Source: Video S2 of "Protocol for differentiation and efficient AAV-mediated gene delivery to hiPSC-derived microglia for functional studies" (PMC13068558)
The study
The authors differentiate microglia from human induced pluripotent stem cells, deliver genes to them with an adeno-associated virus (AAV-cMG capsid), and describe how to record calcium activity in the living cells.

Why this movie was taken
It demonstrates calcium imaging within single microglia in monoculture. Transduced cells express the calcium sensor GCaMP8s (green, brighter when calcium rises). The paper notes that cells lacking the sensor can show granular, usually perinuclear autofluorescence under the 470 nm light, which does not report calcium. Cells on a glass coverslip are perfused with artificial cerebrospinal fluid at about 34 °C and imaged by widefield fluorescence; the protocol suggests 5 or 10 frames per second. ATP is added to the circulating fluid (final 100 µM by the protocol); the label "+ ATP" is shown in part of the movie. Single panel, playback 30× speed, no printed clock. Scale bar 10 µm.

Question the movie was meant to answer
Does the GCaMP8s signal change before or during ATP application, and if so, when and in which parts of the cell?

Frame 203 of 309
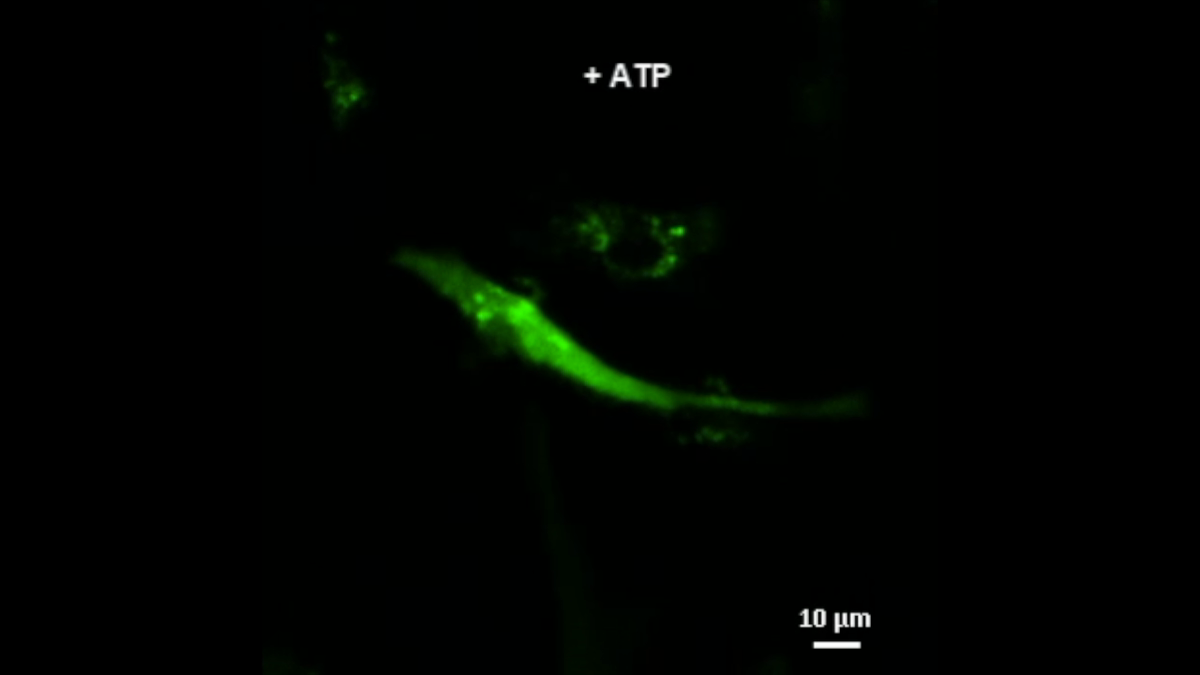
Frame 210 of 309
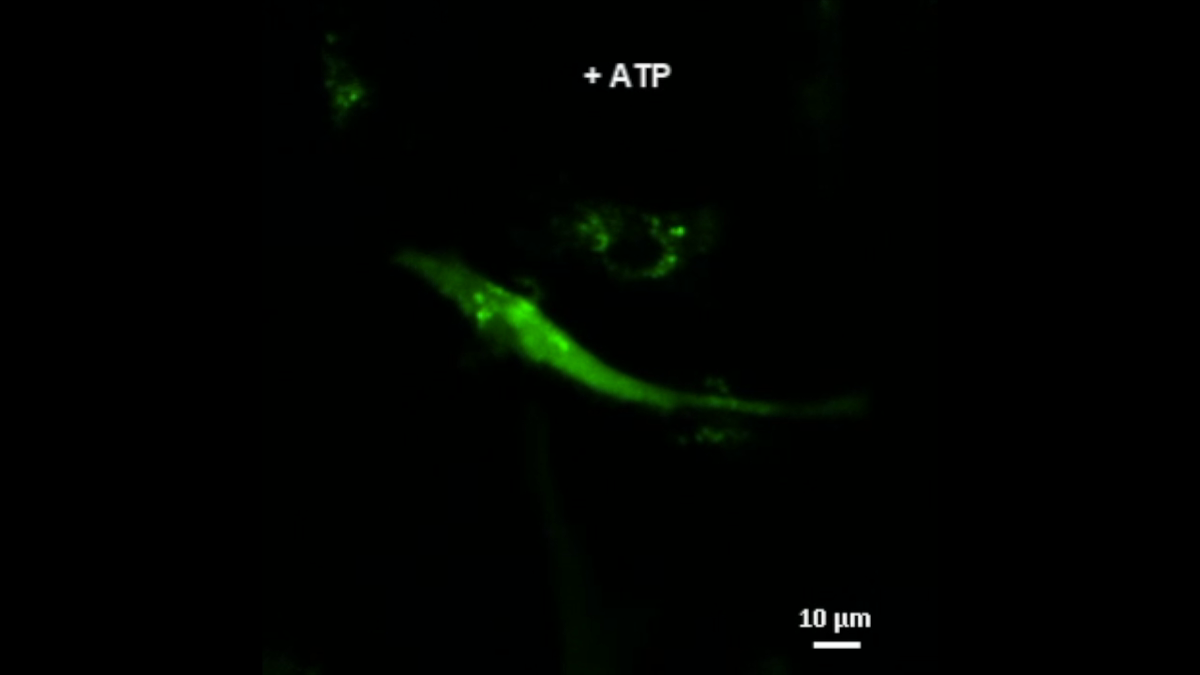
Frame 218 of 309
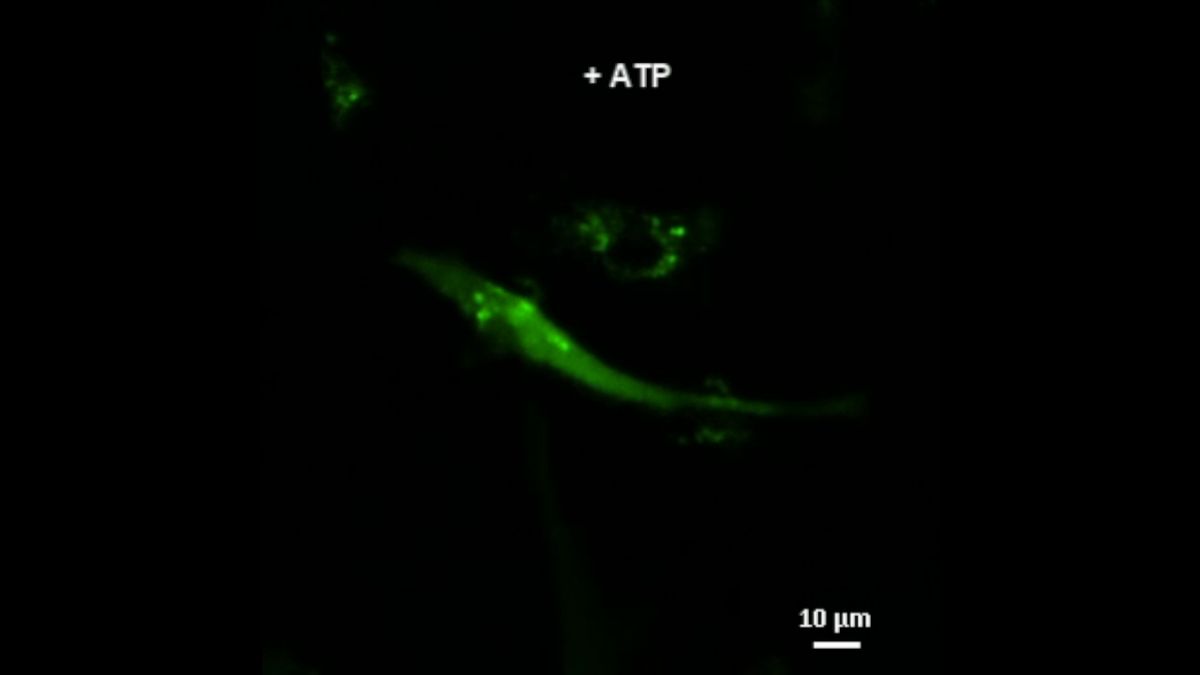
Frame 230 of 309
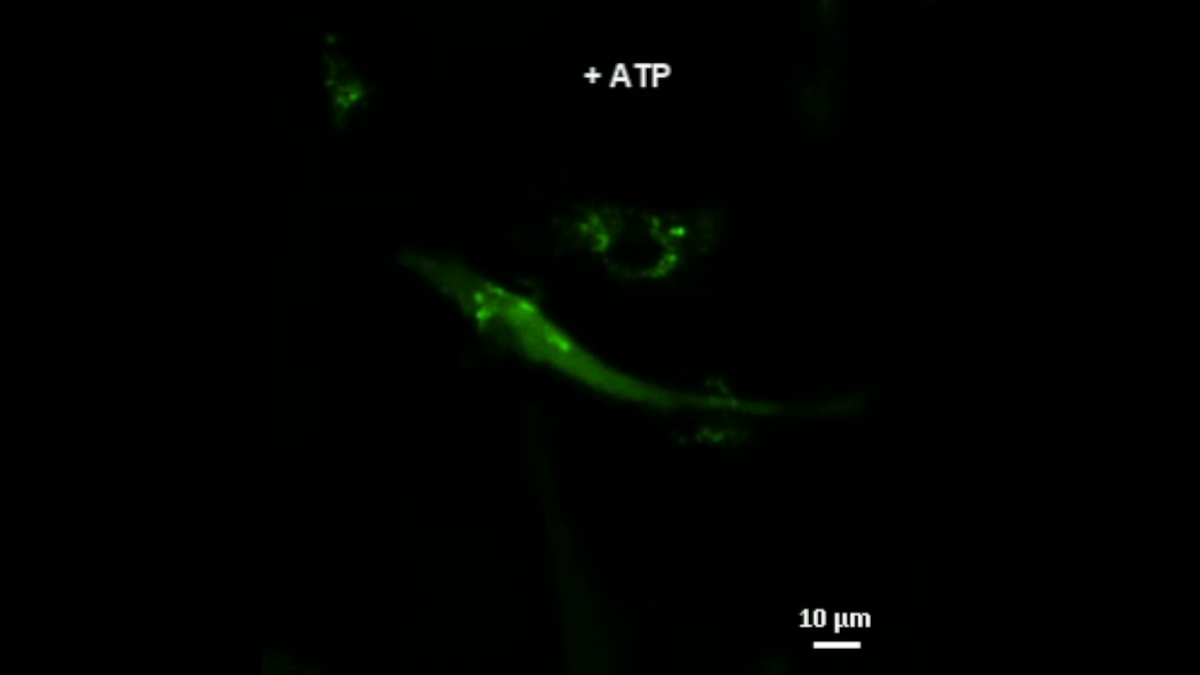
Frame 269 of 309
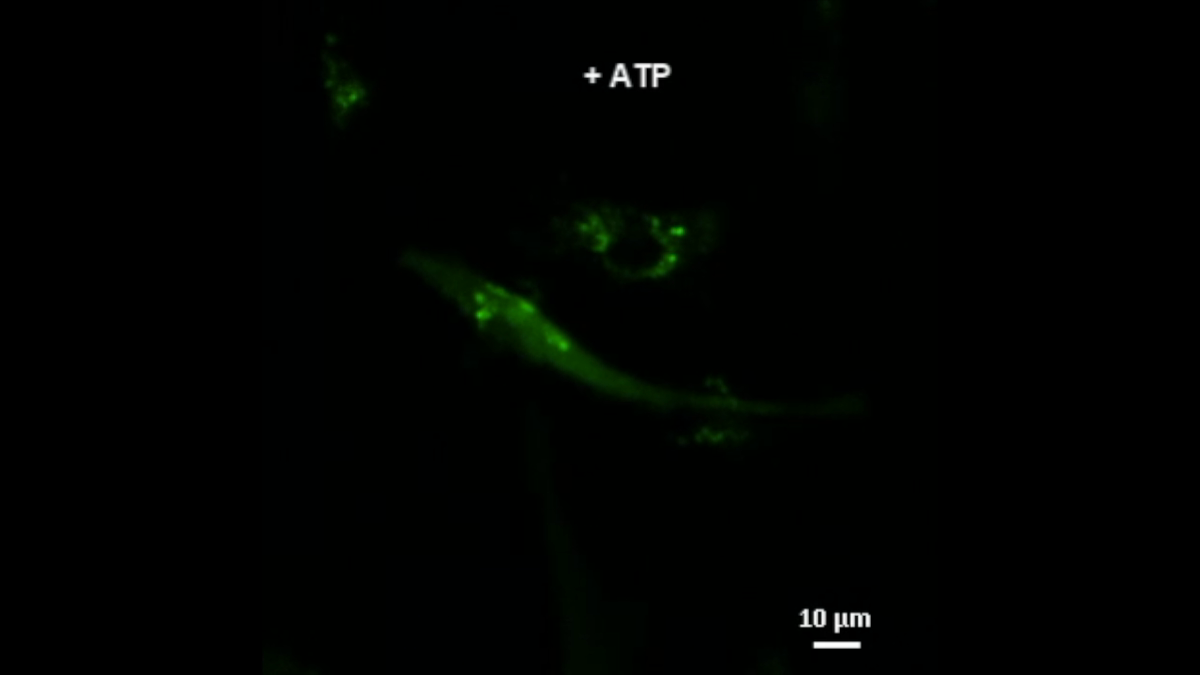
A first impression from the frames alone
After the ATP response the sensor signal falls through its starting level and settles at about half or less. There is no pause at the pre-ATP level: decline passes straight through it (granule-rich half about frame 203, smooth half about 218) and levels off after about frame 250. Final levels are about half in the smooth half and about 0.4 in the granule-rich half and tip. Granules stay sharp and fade by only about 30% over the movie, and the thick middle lost almost nothing in the 110 frames before ATP. Possible causes are resting calcium pushed lower by stimulated pumps or by reduced resting entry, acid quenching of the sensor, cell thinning, or faster bleaching while calcium-bound. If it is truly lower calcium, ATP would have reset the resting level, which matters for any analysis that uses the pre-ATP frames as F0.

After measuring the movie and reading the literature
ATP leaves microglial calcium signal below starting level
In one movie, one human microglial cell brightens with ATP and then settles at about half its starting calcium signal, while a dim neighbouring cell process fades by the same amount without brightening; the paper's other movie does not clearly repeat this.

The tests that would settle the cause (calcium-independent sensor brightness, pH, volume marker, vehicle on these cells) cannot be run here, and the paper's other movie does not clearly repeat the effect. What follows rests on one responding cell and one neighbour.

A microglial cell carrying the calcium sensor brightens when ATP arrives, then dims past its starting level, as the first reader said. Over the whole cell the signal goes from 1.00 before ATP to 2.17 at the peak, 0.95 around frame 218 and 0.52 at the end. Tip and granule-rich end finish lowest (0.35-0.39), the thick middle highest (0.64). The old level is crossed at frames 202-224, and the signal is nearly flat after about 255.

Most trivial causes are weak for this cell. Focus, position and width hold. Autofluorescent granules lose about 20%. Bleaching in proportion to brightness predicts 0.87 in the smooth half, against 0.50 seen. The sensor is not spent: at frame 291 a local flash doubles the signal in the thin process and fades.

A dim, even process of a second cell adds the most. It never rises, departs from trend at frame 121 and ends at 0.43-0.54 in seven clean bands that fall together. Equally dim objects keep 0.78-0.92. Bleaching while calcium-bound, or pump activation by a preceding calcium rise, would not explain it. That it carries sensor is inferred from its texture and slow fading. Against: its broad base narrows, so a shape or depth change is not excluded.

The best reading is lower resting calcium; the sensor's 46 nM affinity would make a modest drop visible (inference). Acidification is the main rival. Mechanism, and whether ATP rather than coincidence is responsible, are untested. Vehicle traces are flat for 40 s, in other cells.

In the other movie, one of five responder regions ends clearly low and three end at or above start, in a moving cell still raised overall. In Fig. 6E the mean is still raised at 180 s. Regions of the main cell also end at unequal levels.

Fig. 9D is this cell: its traces end below baseline, but the axis stops at 120 s, near frame 255, and the text does not comment. The neighbour has no trace. Published iPSC-microglia work I opened reports rises, and I found no report of a fall below rest.

So: real in this movie, partly plotted in the source, probably but not certainly calcium. ATP and vehicle with a reference fluorophore and a pH reporter would decide it.

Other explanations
1. Intracellular acidification dimming the sensor (about 20%): fits both cells, the plateau and intact granules; a residual calcium transient does not exclude it. Not testable here.
2. Faster bleaching while calcium-bound (about 5% as main cause; small contribution likely): predicts 0.76-0.87 and cannot explain a neighbour that never brightened.
3. Thinning, retraction or defocus (about 5% for the main cell): whole-cell sum falls, width and granules hold. For the neighbour about 15%: narrow bands hold width and centre, but its base narrows, and a shift in depth is not excluded.
4. Display or compression artefact (under 5%): matched dim objects and granules fade only 8-22%; the source's own traces dip below baseline.
5. Spontaneous return from a raised pre-ATP level (about 10%): the smooth half was nearly flat before ATP (63.1 to 59.4) and the neighbour changes near the label, but coincidence in one movie is possible. The bulb was relaxing from spontaneous events.
6. Solvent or perfusion effect (about 5%): vehicle traces in Fig. 6D stay near zero for 40 s, but in other cells, and shorter than the roughly 65 s over which this fall develops.

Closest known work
Nearest: PMC13068558 (opened), same cell; Fig. 9D plots the start of the undershoot without comment. Left as new: the flat low level after 120 s, the residual transient on it, and the neighbour that fades without rising.
- PMC8906810 (passages opened): human iPSC-microglia, ADP, Fluo-4/Fura-red and ratiometric Salsa6f; a peak and a level measured at 5 min, with sustained rises in TREM2 knockouts. No undershoot in passages read.
- PMC12424127 (passages opened): iPSC-microglia with Salsa6f; ADP-evoked rises and tonic purinergic influence on motility. No fall below baseline in passages read.
- PMC5083710 (passages opened): BV2 cells, ATP gives sustained rises with fluo-4; opposite late direction.
- PMC10060165 (passages opened): jGCaMP8s affinity 46 nM, near resting calcium.
- PMC10383710 and PMC8175910 (search results only, not opened): calcium entry and plasma-membrane pumps set resting or post-entry calcium in astrocytes or T cells.
- Undershoot from slow pump activation in other cells is recalled from memory only (a lead).

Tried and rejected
- One shared multiplicative fall: dividing the main cell by the neighbour leaves 1.24 (ROI 1), 1.20 (ROI 2), 0.70 (tip), 0.64 (bulb), so the fall is not uniform. This counts against a single common cause of equal size.
- Bleaching proportional to brightness: insufficient.
- Brightness-floor artefact for the neighbour: unlikely from matched objects, though faint edges of its base may be lost.
- Thinning and defocus: rejected for the main cell, only weakened for the neighbour.
- A spreading fall in the neighbour: not seen, half-fall frames 158-167 along its length. The top band (y 430-460) is contaminated by the granules and process beside it and was not counted.
- Gamma test: undefined for the main cell, not used.
- Pre-rise dip: ROI 2 (0.90 at frame 136) too noisy; ROI 3 confounded by relaxation from spontaneous events.
- Repeat in mmc1.mp4: 1 of 5 responder regions clearly low, not counted as a repeat.
- One plotting script crashed after printing its table; only the table is used.

